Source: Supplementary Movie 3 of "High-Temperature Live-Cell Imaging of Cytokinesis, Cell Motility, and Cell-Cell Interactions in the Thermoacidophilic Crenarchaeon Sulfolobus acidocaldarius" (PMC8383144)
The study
The authors set up a heated chamber and a heated oil-immersion objective to film living S. acidocaldarius, an archaeon that grows best at 75–80°C and pH 2–3, at high resolution. The cells are wild type (DSM 639), unsynchronised, from exponentially growing cultures diluted in conditioned Brock's medium. They sit on uncoated glass coverslips bearing patches of gelled medium to help them attach.

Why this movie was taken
To follow neighbouring cells on the glass surface over time. Single panel, differential interference contrast (DIC) with green light at 75°C, 100X objective plus 1.5X lens. There is no fluorescent marker; the bright and dark sides of each cell come from DIC shading. The methods give one frame every 10 s, so 83 frames would span about 14 min if none were dropped; no clock is printed. Scale bar 2 µm.

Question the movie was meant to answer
How do individual cells on the surface behave over time, both alone and in relation to their neighbours?

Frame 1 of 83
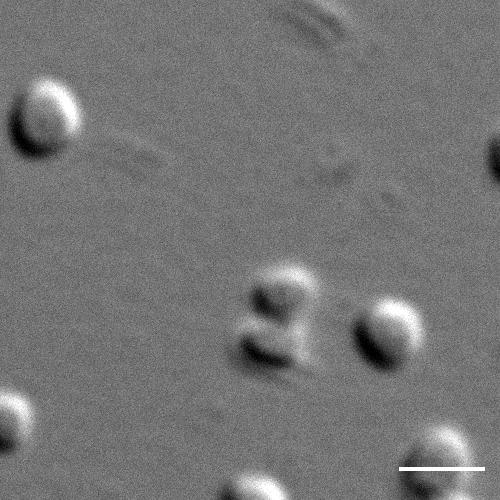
These cells are *Sulfolobus acidocaldarius*, archaea living in hot acid, each enclosed by a tetraether-lipid membrane and a protein S-layer, with no peptidoglycan wall. From other work, the species swims with a rotating archaellum, holds surfaces and other cells with pili and thin threads, and twitches across glass by retracting its adhesion (Aap) pili [PMC11178785]. It divides by ESCRT-III-based constriction, and its cycle takes roughly three hours or more, so about 14 minutes samples only a short slice of any cell's life. None of these filaments is resolved here, so their action must be inferred from how the cell bodies move. The experiment asks whether cells at 75°C stay put, wander, divide, or meet and stick to neighbours.

At the start, most cells sit apart on the glass as smooth, round to slightly oval bodies about 1.5–2 µm across, with crisp DIC relief and intact outlines, consistent with healthy attached cells. Near the centre, two smaller bodies are joined at a narrow waist. They could be daughters late in division, or two cells that adhered, and one frame cannot decide. Their softer outline suggests that they sit at a slightly different height from the sharply defined neighbour less than a micrometre away; it does not tell which of them holds the glass more firmly.

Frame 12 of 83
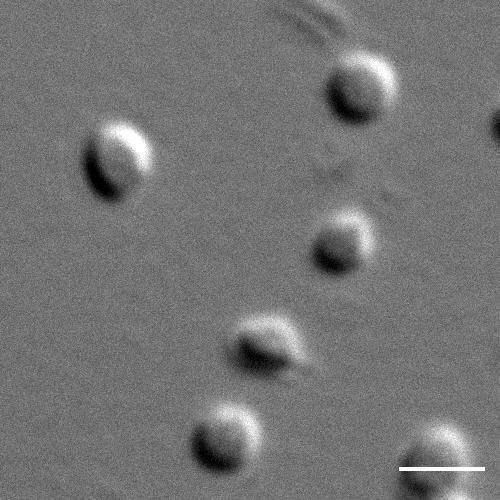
The cells are making and breaking contacts within tens of seconds, while a few stay anchored. The joined pair has come apart. Its lower member holds its place, with a pointed extension reaching toward the glass beside it, whereas its upper partner has drifted away. Before they parted, two rounder cells came alongside. One then travelled briefly beside the upper partner before separating, and the other paused against the anchored cell and moved off.

The soft-edged lower cell of the pair is thus the firmly held one, and its crisp neighbour was mobile. The cell by the scale bar has also stayed put.

Late division could explain the pair, since the upper member is among the smallest cells in view, but I saw no progressive constriction, and temporary adhesion fits equally well. The moving cells take different directions, which argues against simple stage drift. Steps of about a micrometre per frame need no archaellum-driven swimming. In other work, cells of this species twitch by retracting Aap pili and cover about 6 µm in 5 min as a random walk, or roughly 1 µm per 10 s [PMC11178785], so twitching is the likeliest motor here. Hindered Brownian motion near the glass may add to it, and pili or threads probably tether the anchored cells.

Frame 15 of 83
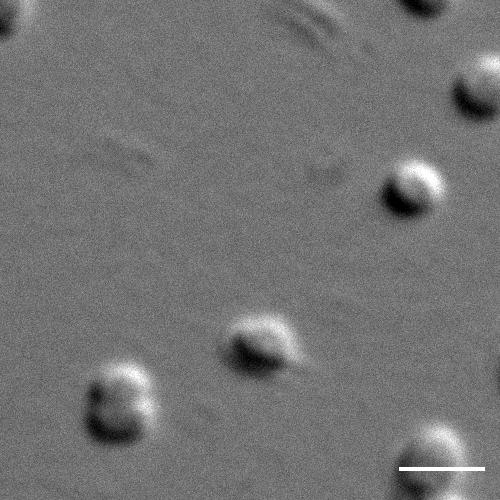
A cell appears to be starting to divide while the pointed cell and the scale-bar cell keep their grip. At frame 15 opposing notches indent both flanks of a body about 2.3 µm long, and one frame earlier a body of similar length has shallower notches. An ESCRT-III ring would pinch a dividing cell in this way, and another movie of this study shows the same notched outline as a cell of this strain begins cytokinesis. Two small overlapping cells remain possible. The notched body is probably the oval cell, which lay smooth at its site until frame 13 and matches it in length, after a step of about 2.6 µm; 10 s gaps keep the identity uncertain. The blurred body over the vacated site at frame 14 is then probably another cell passing above the glass, although it could be the oval cell lifting off. The elongated mark uncovered there was already visible at frame 1 before the cell arrived, so it is not something this cell left behind.

The pointed cell's extension still faces the same way, which fits a tether or stretched adhesion better than random wobble. The former upper partner moves off in short steps, while the round cell below the anchored one passes alongside the scale-bar cell and disappears without sticking, so contact alone does not secure adhesion.

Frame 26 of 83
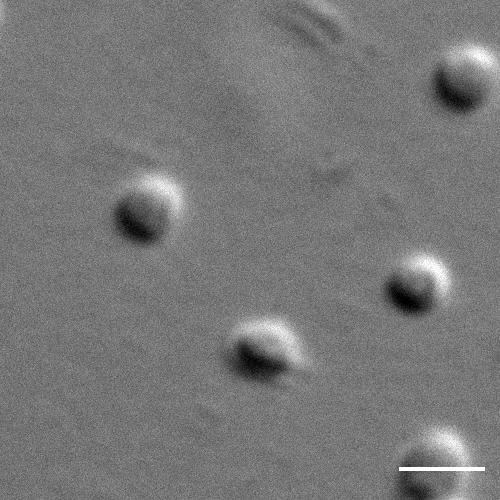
The notched body goes on cleaving, and a cell that looked settled lets go. From notches on its flanks at frame 15, the large body acquires a cleft across its full width by frame 19, about 40 s later, while turning roughly a quarter-turn with both lobes together; it leaves view by frame 21. A late divider with an ESCRT-III-constricted neck is the best reading. In another movie of this study a dividing cell goes from first notches to a full-width cleft in about a minute, and its halves then stay joined for more than eight minutes, so the lack of separation here is no argument against division. Two tightly adhered cells are less likely but not excluded, because DIC shading also changes with orientation.

The small round cell above and beside the pointed cell keeps its place from frame 15 to frame 19, creeps about 0.5 µm, then releases by frame 21 and wanders in steps of a micrometre or more, dipping slightly out of focus at first. The faint mark beside its former site was already there at frame 1, so this cell did not deposit it. The pointed cell and the scale-bar cell still hold.

Another cell abuts the scale-bar cell for about 20 s but does not stay.

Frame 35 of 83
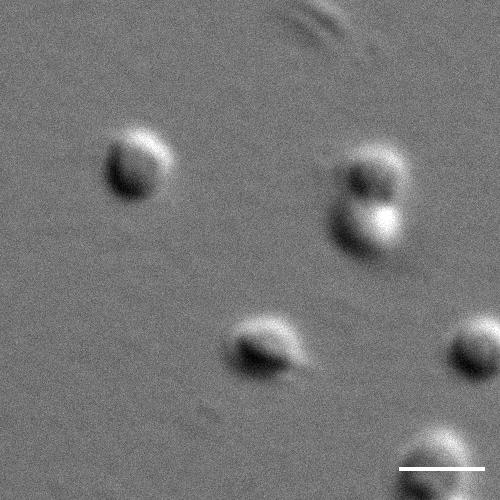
A cell has anchored where faint marks lie on the glass, and a second cell has now met it. The newcomer is probably the small round cell that stayed almost still above the pointed cell's tip from frame 25 to frame 29, since it is the nearest mobile cell at frame 30 and would need steps of only about 1.1 and 1.7 µm. By frame 31 it sits beside one mark, slightly tapered, and it barely moves through frame 35 while free cells shift by a micrometre or more. A faint streak reaches from its flank toward the mark. The mark has been there since frame 1, so the cell may have caught residue, gel or a glass defect, though the overlap could be chance.

The pair at frame 35 formed by arrival, not division: the anchored cell was single at frame 33. Its partner's blurred, altered relief suggests overlap at another height, so adhesion is unproven. This makes a chance encounter more plausible for the frame 1 pair too.

Another cell beyond the pointed cell's tip creeps away by up to half a micrometre per interval, and a further one touches the scale-bar cell without staying. Both long-term anchors still hold.

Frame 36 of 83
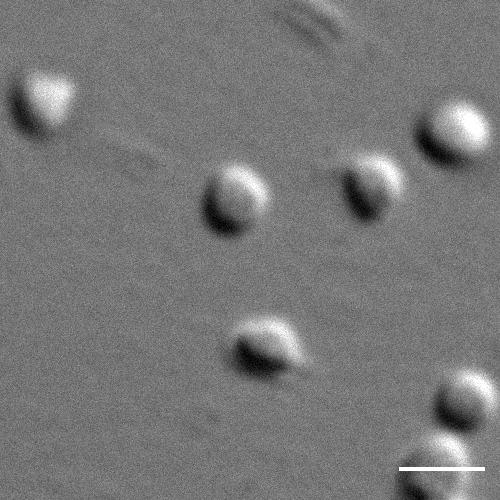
The anchored newcomer keeps its place while its partner leaves within one 10 s interval, so this contact was a brief encounter. The remaining cell shows a complete, slightly tapered outline with no half-cell missing, which supports overlap or weak adhesion rather than division. A faint streak still meets its flank, in keeping with a tether to the glass, though DIC cannot show what it is.

The cell at the upper left has also moved away from the faint elongated mark beside it. Three separate bodies now lie around these vacated positions, but with steps of 2–3 µm between frames, I cannot say which is the former partner, which is the displaced cell and which is a new arrival. At the pilus retraction speed of about 0.3 µm/s measured in other work [PMC11178785], twitching could cover such a step in 10 s; diffusion close to the glass, weak flow or swimming remain alternatives.

A cell, probably the one from the right edge, now touches the scale-bar cell; whether it sticks is still unknown. The scale-bar and pointed cells both hold, so grip on the glass still outlasts most contacts between cells.

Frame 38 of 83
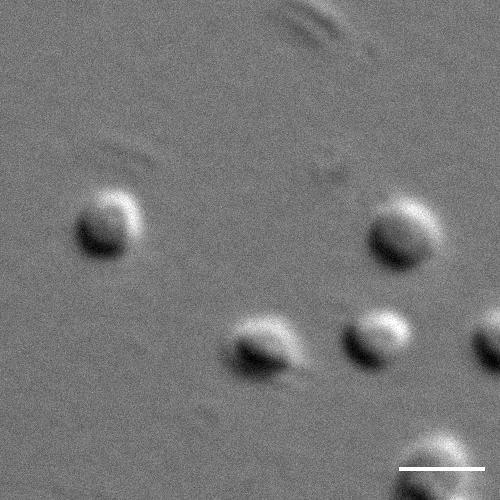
The newcomer's grip fails after roughly a minute, so a site that holds one cell need not keep it. By frame 37 a rounder, broader body sits there, about 0.4 µm from the earlier position, and a small cell lies nearby. One frame later the site is empty, exposing a faint mark. Size suggests that the small newcomer let go first, while the larger cell from the upper right paused at its place and moved on. With 10 s gaps, though, the newcomer may simply have shifted and then released. The mark persists without its occupant, so residue alone does not ensure adhesion; probably too few pili or threads engaged.

The small cell is now close to the pointed cell's tip but not visibly attached. The scale-bar cell's visitor separates by frame 37, making this another brief encounter. Both long-term anchors hold; their shared softening suggests a focus change, not loosening.

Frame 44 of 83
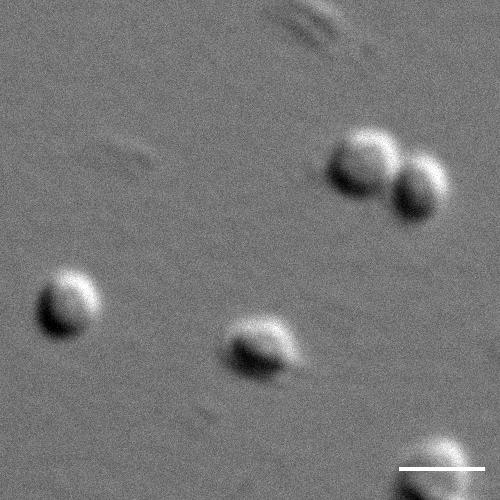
Contact still forms and dissolves faster than cells anchor. The small cell near the pointed cell's tip never attaches to it. It meets the larger round cell for one frame, then separates, and the larger cell next abuts a third near the right edge. A ring-like, altered outline there one frame later suggests overlap or a cell at another height.

The current pair forms by arrival: two single cells, one frame earlier about 4.5 µm apart, now touch. Their unequal sizes suit an encounter rather than division, and adhesion is untested. The larger partner sits against the old glass mark, but has not yet shown any hold.

The left-hand cell lingers beside the elongated mark for two frames, then moves about 3 µm in one interval, so the mark again fails to retain a cell. Such a pause and jump fits twitching by retractile Aap pili, which in other work gives a saltatory random walk [PMC11178785]; hindered diffusion in hot, thin medium could also produce the step, so swimming need not be invoked. The pointed and scale-bar cells stay anchored, and the extension keeps its direction, consistent with a lasting tether.

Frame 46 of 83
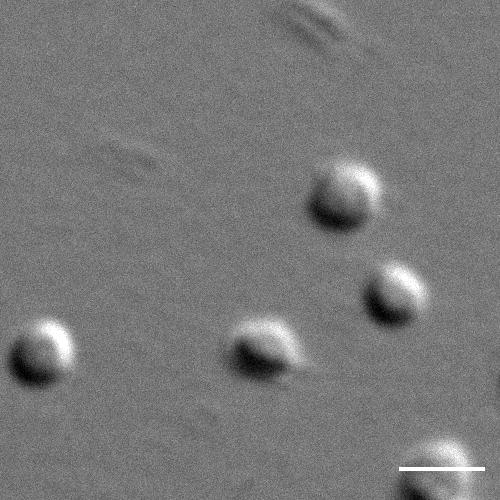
The pair was only a brief encounter: within 10 s its partners separated from about 1.4 to 3 µm between centres, and each kept a complete outline. That supports weak or no adhesion rather than division. If size identifies them correctly, the smaller cell then moved about 2.5 µm back past its former partner without touching it again. The left-hand cell stepped outward and then partly back. Such reversals argue against steady flow. They suit twitching, which has little directional persistence in this species [PMC11178785], as well as random motion near the glass, and tumbling or reversing swimmers are not excluded.

The larger cell behaves differently. After leaving the glass mark by about 1 µm, it barely moves over the next interval, and its small shift matches that of the anchored pointed cell. It may have just caught the glass away from that mark, probably through a few pili or threads, but one interval cannot separate a tether from a pause. The pointed and scale-bar cells remain anchored.

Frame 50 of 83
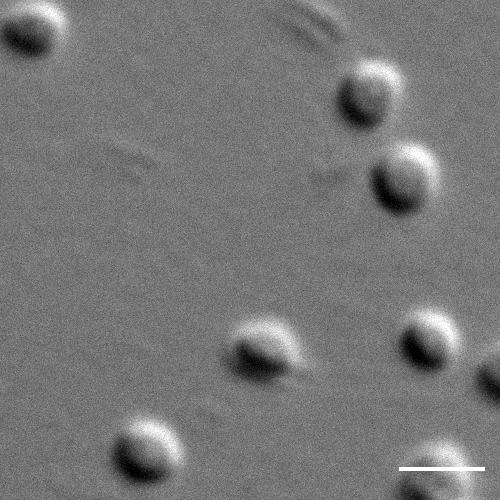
The mobile cells still pause and touch without committing. The larger cell's apparent catch was only a pause: it shifts about 0.9 µm, almost stops for one interval, then moves 1.2 and 1.7 µm, uncovering the old glass mark. It now lies close to a recent arrival, with a thin gap between them.

The left-hand cell reaches the anchored pointed cell's blunt side, touches it for one frame and leaves, without dislodging it. The small cell passes the extension's tip, nears the scale-bar cell and backs away. Even cells with a firm hold on the glass therefore need not capture neighbours.

By my estimate, a free cell this size in water at 75°C would diffuse roughly 5–6 µm in 10 s, and still about 3 µm if the wall tripled its drag. The cells here step about 1–2 µm and stop almost dead in between, so they are not simply diffusing. This stop-and-go suits twitching: wild-type cells in other work average about 6 µm in 5 min, roughly 1 µm per 10 s for a random walk, whereas mutants unable to assemble Aap pili mostly wobble in place [PMC11178785]. The pili themselves are not visible here. A partly visible cell at the right edge stays put for about 20 s, so it may be anchored. Both long-term anchors hold.

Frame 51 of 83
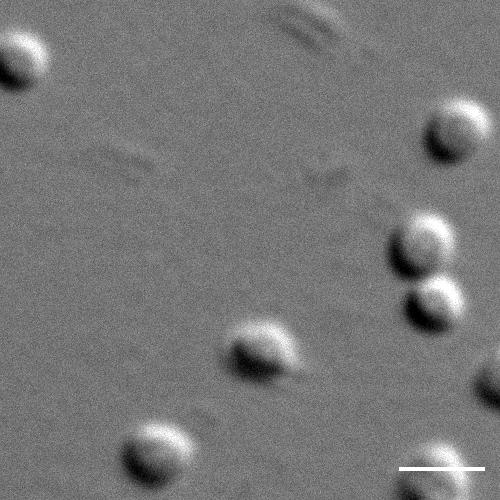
Two mobile cells have met, and the pair they form looks much like a late divider although it comes from arrival. The small cell moved about 0.8 µm and now abuts a larger one across a narrow waist. One frame earlier that partner was probably almost 4 µm away centre to centre, and the small cell's only close neighbour was the cell at the right edge, which has not joined it. This shows again how little the frame 1 pair's shape says about division. Both outlines stay complete and crisp, so the cells probably lie at a similar height, but one frame cannot tell adhesion by pili or threads from simple touching.

The partner is probably the former glass-mark cell, after a 1.7 µm step, while its recent neighbour moved about 2.2 µm away. Their similar sizes mean they could have swapped places.

The round cell below the pointed cell shifts only about 0.25 µm, and the right-edge cell about 0.2 µm. Either may be loosely tethered or pausing. The pointed and scale-bar cells keep their hold.

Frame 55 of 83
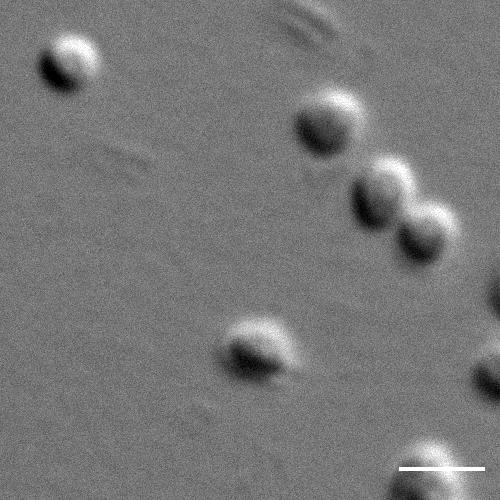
Two cells are meeting and parting repeatedly without staying joined, while the smaller one briefly holds the glass. It shifts only about 0.2 µm per interval through frame 54, but its larger neighbour steps about 2 µm away at frame 52, returns to touch it at frame 53, leaves again and is in contact at frame 55, assuming identities are right. The small cell then moves about 1.3 µm, so its hold was short. Random motion would bring such cells back together by chance. A retracting pilus could also do it, since Aap pili pull cells together in dynamic cell-to-cell interactions in other work [PMC11178785]. Complete outlines and clear gaps argue against division.

A third round cell now lies close to the pair with a thin gap; it may be the upper-right cell after a roughly 4 µm step, or a new arrival.

The round cell below the pointed cell leaves by frame 54, so my suggested loose tether was probably just a pause. The right-edge cell, in contrast, stays throughout and is more likely anchored. The pointed and scale-bar cells still hold.

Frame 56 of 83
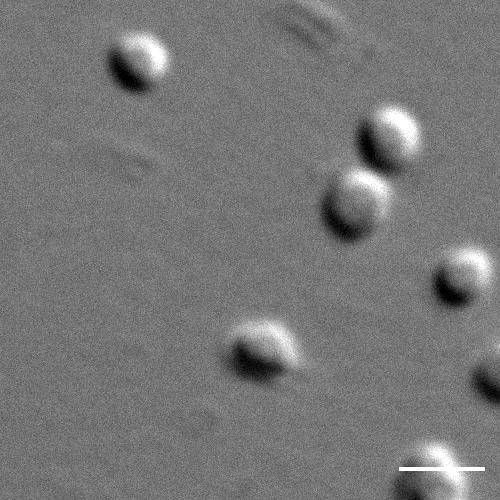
The pair has separated again, and a different contact has formed beside it within one 10 s interval, so partners are exchanged rather than kept. The small cell probably moved about 1.3 µm away and now lies roughly 3 µm from its nearest former neighbour, with no visible connection. It could instead be the body that was half in view at the right edge, since that one has gone from its place.

The larger cell and the third cell, previously about 2 µm apart, now touch or nearly touch at about 1.6 µm. Their outlines hint that they swapped places, the rounder one now below, but 10 s gaps leave this open. Both outlines are complete, supporting an encounter rather than division. The fast exchange of partners means that any pilus link between them would have to release within seconds; independent twitching or diffusion is enough to explain it.

The scale-bar cell, still in place, now has a dent in its exposed flank, which was smooth ten frames ago. This could be the first furrow of a division or a second cell overlapping it; part of the cell lies out of view.

The left-hand cell steps about 1.6 µm. The pointed and lower right-edge cells still hold, and the pointed cell's roughly 0.1 µm shift resembles that of the glass marks, so it reflects drift, not slipping.

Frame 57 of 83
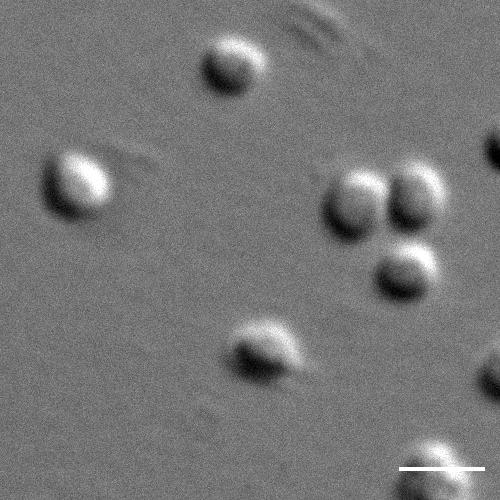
A temporary three-cell cluster has formed by arrival. One member of the touching pair shifts less than 0.2 µm, so the glass may be holding it, although earlier catches like this proved to be pauses. Its partner probably swings about 1.5 µm around it, from above to its right, as a cell rolling along a weak contact might. It could equally have been replaced by another cell between frames. The small cell probably returns by about 1.3 µm and now lies just below, with little or no gap.

From other work, *Sulfolobus* Ups pili join cells into aggregates after DNA damage, whereas Aap pili already support dynamic cell-to-cell interactions in unstressed cells [PMC11178785]. Transient pilus contacts or chance crowding near one slowed cell would both fit the rapid partner changes. All three outlines look complete, so nothing points to division within the cluster.

Two separate round cells now lie to the left where there was one, and another enters at the right edge. The left-hand cell could be either, after a step of about 2 or 3 µm. The pointed, scale-bar and lower right-edge cells hold.

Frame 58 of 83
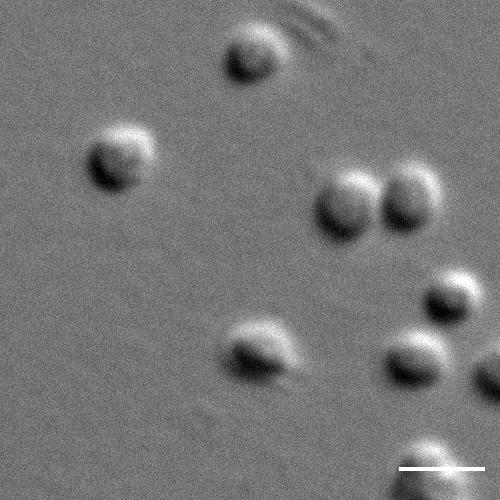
The three-cell cluster has lost a member, but its upper two cells stay side by side, the first contact among the recent encounters to outlast an interval without a visible change. Both match the pointed cell's roughly 0.1 µm drift to within about 0.1 µm, so each is probably slowed by the glass, perhaps through pili or threads. Being held separately would keep them together as well as a cell-to-cell bond would, and a single interval may still be just a pause.

The third member has moved off. Two round cells now lie below, nearly touching and about 1.7 µm apart. Each is about as large as the departed cell, so they are not its daughters. One is probably that cell, after a step of 1.2 or 2 µm, and the other may be the body from the upper right edge, now gone from there.

The left-hand cell moves about 1.2 µm onto the elongated mark and looks rounder, suggesting it turned or changed height. The pointed, scale-bar and lower right-edge cells hold.

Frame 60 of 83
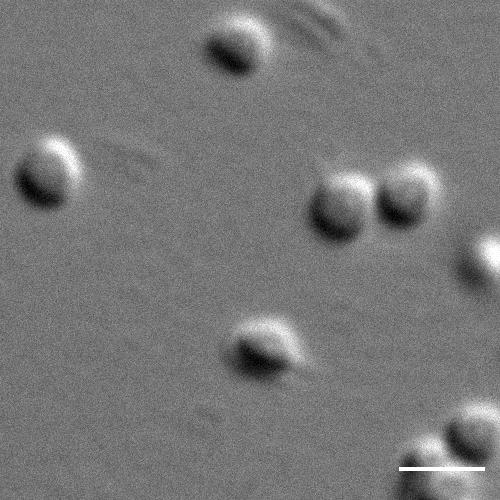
The two upper cells remain side by side for another 20 s, making theirs the longest of the recent contacts. Their spacing stays near 1.5–1.6 µm. The left cell creeps about 0.25 µm relative to the pointed cell, and the right one shifts about 0.2 µm and largely returns. Such small excursions fit short, flexible tethers, probably pili or threads to the glass, although a bond between the cells could add to the restraint.

The dent in the scale-bar cell has deepened into a cleft between an upper lobe and a lower one, while the whole body stays where it was. A cleft that deepens over tens of seconds looks like cytokinesis, although a second cell sliding out from beneath is not excluded, because the lower part lies out of view.

The lower right-edge cell was not a permanent anchor: after roughly 100 s it leaves its site by frame 59, just as a mobile cell appears beside that position. Release by chance or by a nudge are both possible. One of these two cells probably then reaches the scale-bar cell, giving another contact by arrival. The smaller mobile cell moves to the edge and blurs, probably lifting away from the glass.

The left-hand cell pauses one interval on the elongated mark, then moves about 1.7 µm off it. The pointed cell holds.

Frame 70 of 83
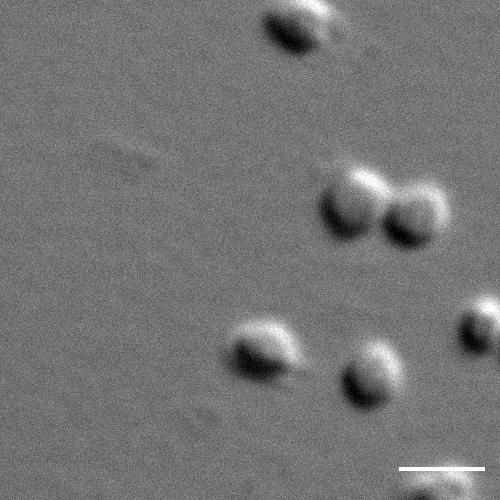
The scale-bar cell most probably divides. Its cleft deepens until a bright seam runs between two bodies by about frame 64. The upper body, smaller than the single large cell of the early frames, rounds up, shifts by frame 67, moves off to the side at frame 68 and is gone from the site by frame 69, while the lower body stays. From first dent to parting takes about two minutes, and the other movies of this study show the same course in dividing cells of this strain: dent, cleft, two joined lobes, then one half leaving. ESCRT-III constriction would drive it, unseen here. The lower part is outside the view, so a cell sliding out from beneath cannot be ruled out. A larger round cell lingers against the upper body for about a minute from frame 60. One of the two cells now to the right of the pointed cell may be the released daughter.

The upper pair stays together for another 100 s. Late on, it pivots by about 20° and its centres draw slightly closer. This coordinated turn favours a weak cell-to-cell bond more than two separate tethers did, but does not prove it. The pair formed by arrival, so its narrow waist is not division.

A cell near the upper edge moves about 1.4 µm onto a ridged mark by frame 62 and is still there at frame 70, so a marked site can hold a cell, probably through pili or threads. The left-hand cell has left view; the pointed cell still holds.

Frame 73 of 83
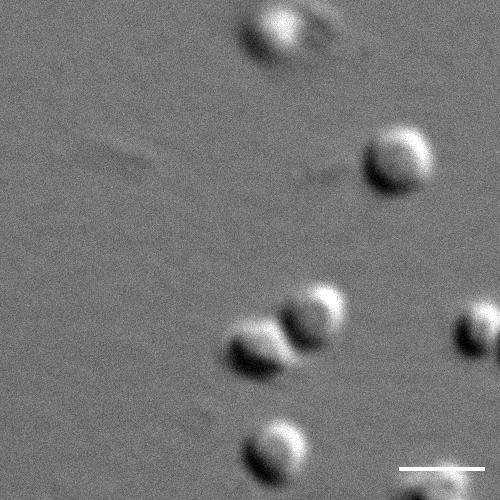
The long-lived contact gives way. After about two minutes together, the upper pair has separated by frame 71, from about 1.4 to 2.3 µm between centres. Both cells move in that same interval, which fits two separate glass tethers poorly; a shared hold, with one cell gripping the glass and the other gripping it, is my best guess. Both outlines are round and complete, supporting reversible adhesion after arrival rather than division. One cell pauses for an interval and the other steps about 1.8 µm.

By frame 73 the cell on the ridged upper mark has been replaced by a blurred body about 0.6 µm away, exposing the mark. The settled cell probably let go and is lifting off the glass, though a former pair member could have displaced it, so the attachment I called strengthened was temporary.

A round cell now touches the anchored pointed cell; with 2–3 µm steps, I cannot say which one. The right-edge cell has held for 30 s, and the pointed and remaining scale-bar cells still hold.

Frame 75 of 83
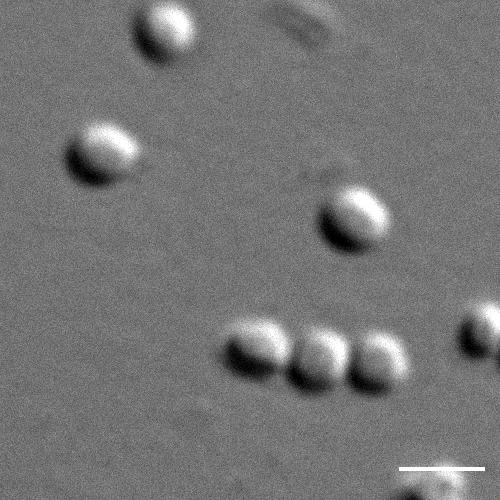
The pointed cell has become the end of a three-cell row, built by arrival rather than division. Its round neighbour stays against it through frame 74, shifting only about 0.2 µm. By frame 75 the contact has swung about 30° around the anchored cell, and a third cell has joined beyond it. The lower cell has left its place and is probably the recruit, after a step of 2–3 µm. It could instead have taken the middle position while the neighbour moved outward. Swinging with contact kept suits a weak, pivoting bond, perhaps through pili, but crowding also fits.

All three outlines are complete, and centres lie about 1.4 µm apart. The anchored cell does not budge, so its grip on the glass withstands two neighbours, though its tip is now hidden.

The blurred body leaves the ridged mark by frame 74, which fits release. Another cell appears at the left and reaches the elongated mark after about 2 µm; whether it holds is untested. The right-edge and scale-bar cells remain.

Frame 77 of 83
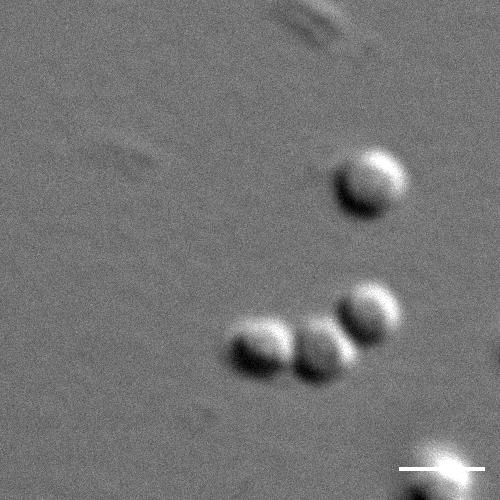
The three-cell chain holds together while bending, the best evidence yet that neighbours can be linked by flexible bonds. The outer cell swings about 30° around the middle one by frame 76 and roughly 10° more by frame 77. Spacing between neighbouring centres stays near 1.4 µm, and the middle cell also pivots slightly around the pointed cell. Chance crowding would more likely open gaps, so pili or threads probably join the cells, although 20 s is short and glass tethers could help. The pointed cell's 0.1 µm shift resembles the drift of the glass marks, so it still anchors the chain.

The left-hand cell leaves the elongated mark by frame 76, so residue again fails to retain a cell. The right-edge cell is gone by frame 77 after about a minute of holding. The round cell above the chain pauses, then moves about 0.9 µm.

The scale-bar site now shows a blurred, taller body; its occupant may be lifting, or another cell may have settled over it.

